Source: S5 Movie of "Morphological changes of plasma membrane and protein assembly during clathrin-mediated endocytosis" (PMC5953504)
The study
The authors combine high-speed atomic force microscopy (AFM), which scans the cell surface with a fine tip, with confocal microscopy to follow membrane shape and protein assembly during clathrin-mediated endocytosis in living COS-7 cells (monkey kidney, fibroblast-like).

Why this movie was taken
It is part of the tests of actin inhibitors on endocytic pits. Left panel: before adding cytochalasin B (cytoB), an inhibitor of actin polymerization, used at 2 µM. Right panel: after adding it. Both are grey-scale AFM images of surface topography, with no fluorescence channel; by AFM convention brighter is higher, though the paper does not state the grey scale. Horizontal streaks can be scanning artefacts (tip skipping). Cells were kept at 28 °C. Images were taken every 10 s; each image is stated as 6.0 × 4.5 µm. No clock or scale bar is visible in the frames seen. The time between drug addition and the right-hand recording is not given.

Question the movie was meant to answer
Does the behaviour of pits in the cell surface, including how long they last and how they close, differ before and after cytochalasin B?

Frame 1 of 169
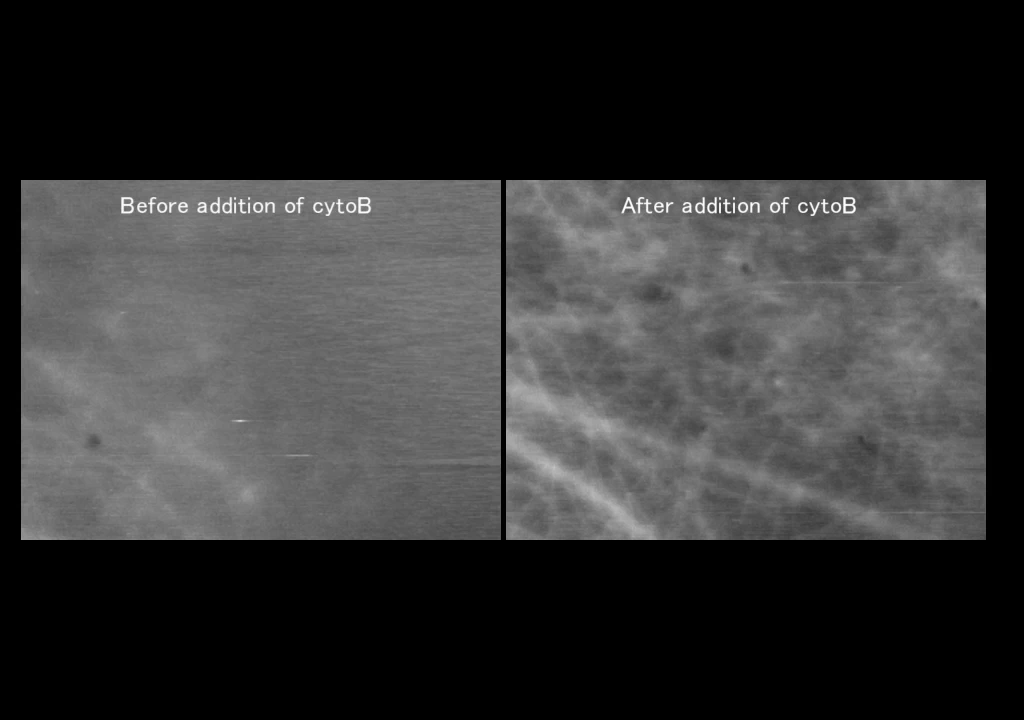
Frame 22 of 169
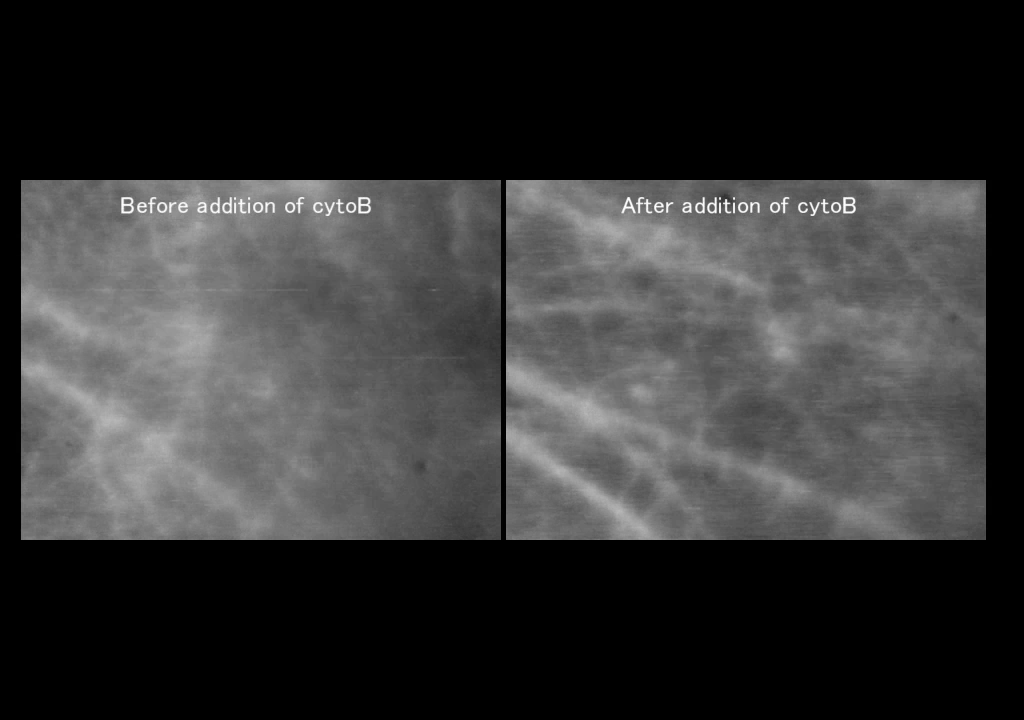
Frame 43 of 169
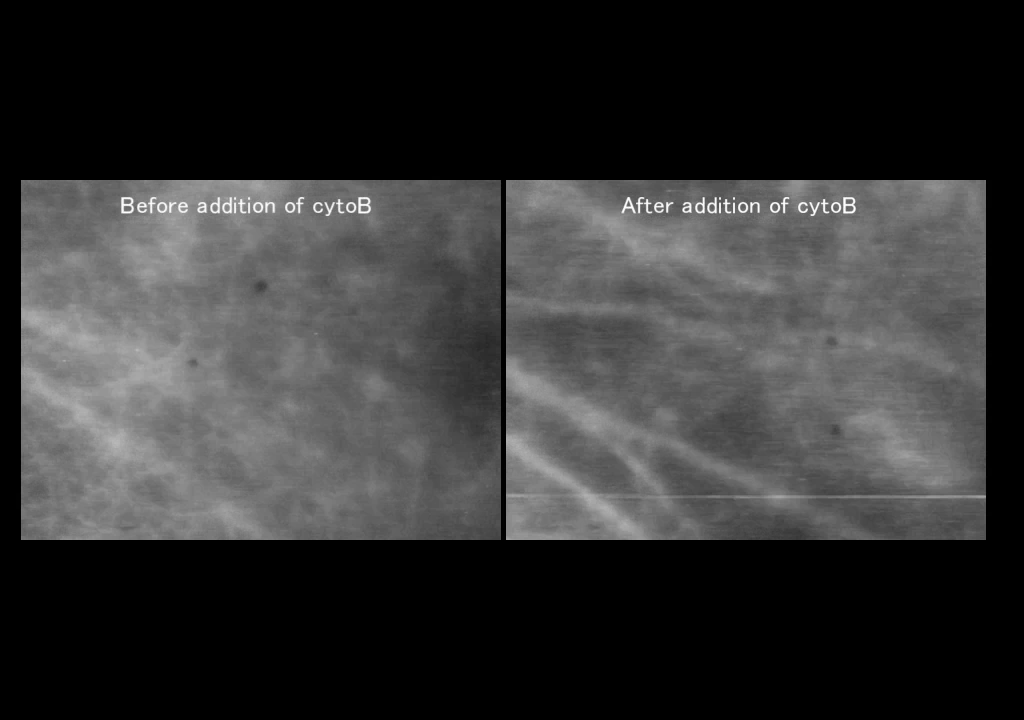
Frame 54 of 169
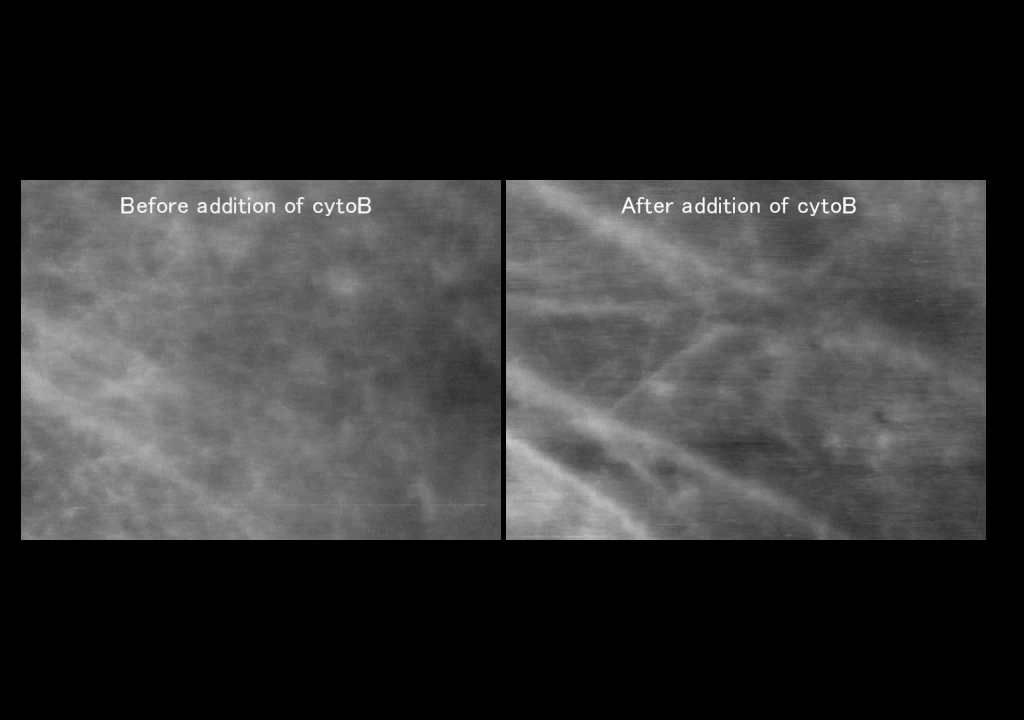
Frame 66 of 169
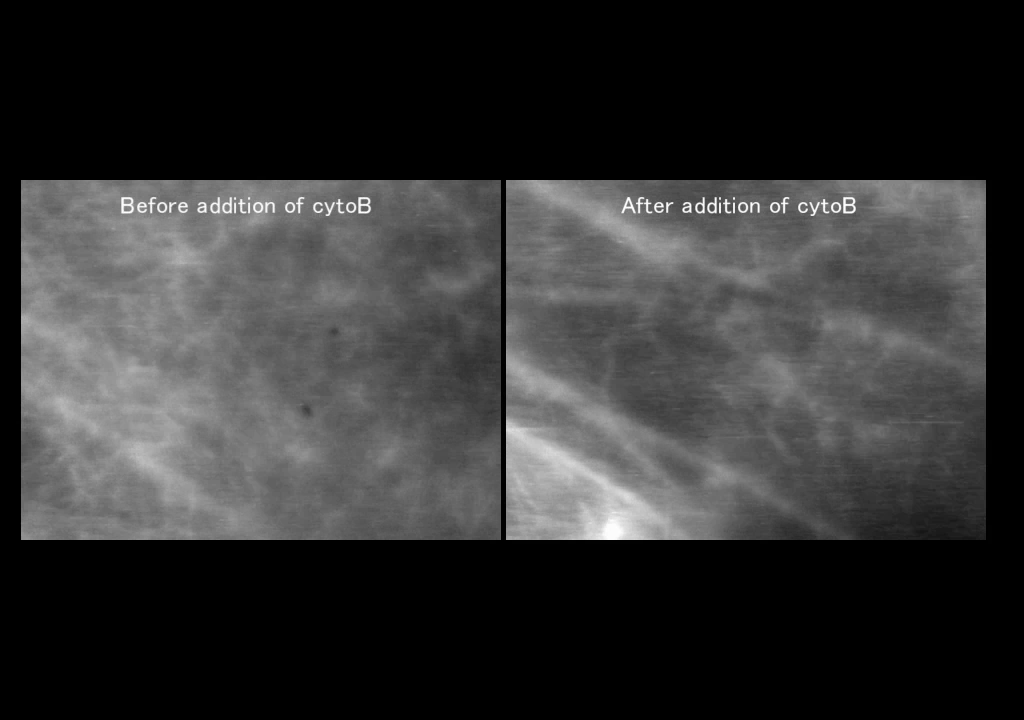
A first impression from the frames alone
Treated pits blink open and shut at nearly fixed sites every 40-50 s. Seen: separate treated sites lose and regain a distinct pit at almost the same place, typically open about 20 s, often out of step, with no lasting mound over them. Known: cytochalasin B caps barbed ends, and branched actin can help pit closure. Inference: a coat whose neck cannot seal may open and shut repeatedly, or a hot spot may restart pits quickly. The rhythm itself is not explained by loss of capping, and could reflect repeated failed constriction. Weakness: sites were noticed because they recur, and the 10 s scans undersample the cycle.

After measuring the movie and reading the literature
Drug-treated pits reopen repeatedly at fixed sites
In one cell treated with an actin inhibitor, all eight pit sites that were followed closed and reopened at almost the same place, usually every 40-60 s; the paper already reports such reopening, and the loose regularity was not seen in a second treated cell.

The decisive tests could not be run: S5 has one treated cell, no clathrin channel, no vehicle control and 10 s sampling. The only other cytochalasin B movie, S8, does not show the rhythm: 18 of 22 pit tracks have no real gap, and the four real gaps last one frame.

What is seen is nevertheless clear. All eight treated sites that were followed close for at least two images and reopen near the same place; 4 of 17 untreated sites do. An automatic list gives 13 of 15 treated sites with such gaps. The longest single linked track holds eight openings; eleven needs a hand join. Sites are out of step, no frames are repeated, and the treated background changes more slowly than the untreated one, so whole-frame artefacts and a thinned recording are unlikely.

The timing is loosely regular. Of 33 peak intervals, 26 lie at 40-60 s, with variation of 0.29 against 0.46 in shuffled traces; dropping the best site leaves 0.30. Other measurements disagree: the automatic intervals vary by 0.54, and autocorrelation at 50 s is weak, and negative in two of six sites. Sites were picked for recurring. This is not evidence of an oscillator.

Most openings deepen over a few images and vanish in one. Untreated pits also end abruptly, so this shape is not specific to the drug; what differs is the open time, a median of three images against seven. The si-control cell in S10 also has short open runs, a median of four images.

The paper already reports the main result. It calls it re-opening, counts it in 67% of pits with cytochalasin B against 20% without, and shows several rounds in Fig 7C, S9 Fig and Fig 6B. In Fig 6B clathrin falls and rises with the openings, which leans towards new pits at a retained site. Against that, the paper's treated phase durations exceed the cycle seen here, and its authors doubt that the drug promotes re-formation. The few S8 gaps are split on clathrin. A neck that closes reversibly remains possible.

Outside this paper, the nearest work found repeated budding from persistent coated structures, with a larger share of such events under latrunculin, but slower and rarer scission. 

The observation is confirmed for one cell, the mechanism is untested, and what remains new is only the interval distribution and number of rounds in that cell. Imaging at 1-2 s with clathrin and a pH-sensitive cargo, in several cells with vehicle, would decide.

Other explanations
Reversible neck closure or re-fusion of the same coat: about 30%. For: gaps of 1-3 frames, partial clathrin retention in Fig 6B, one S8 gap without a dip. Against: gradual re-deepening; clathrin rises and falls in Fig 6B.
State of this one cell (mechanics, drug time, tip pressing on a softened cortex) as the main cause: about 15%. For: S8 does not repeat it. Against: unsynchronised sites. Tip force was not tested, nor were the bright transient bumps in frames 16-35.
Scan artefact, drift, repeated or thinned frames: under 5%. The same detector follows long continuous openings in the left panel.
Caveolae rather than clathrin pits: low, not testable in S5.

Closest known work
PMC5953504 (opened, source): same re-opening at fixed sites under cytochalasin B, plotted and illustrated over several rounds. Left over: interval statistics and chain length in one cell.
PMC3323523 (opened, passages): the nearest outside paper. Coated structures host several non-terminal scissions; the time between scissions equals nucleation to first scission; latrunculin-B raises the non-terminal share. It differs in cell type, drug and assay, and there the drug makes scission rarer and slower.
PMC10393992 (opened, word search found nothing on re-open, cytochalasin or latrunculin): AFM of actin-driven pit closing.
PMC11166961 (abstract only): clathrin-mediated pore closure in chromaffin cells.

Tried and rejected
A plain difference-of-Gaussians detector picked up cortical mesh and was replaced by ring contrast. Frame repetition, thinned recording, random on/off switching and synchrony were tested. Clathrin across S8 gaps was too sparse (4 of 22 tracks, all one-frame gaps) and crowded to decide. Long "cycles" under jasplakinolide were judged dropouts from the pattern only. "Eleven openings", stated before, depends on a hand join and is narrowed to eight. Not run: blind selection, vehicle control, bump correlation, S1 scoring.

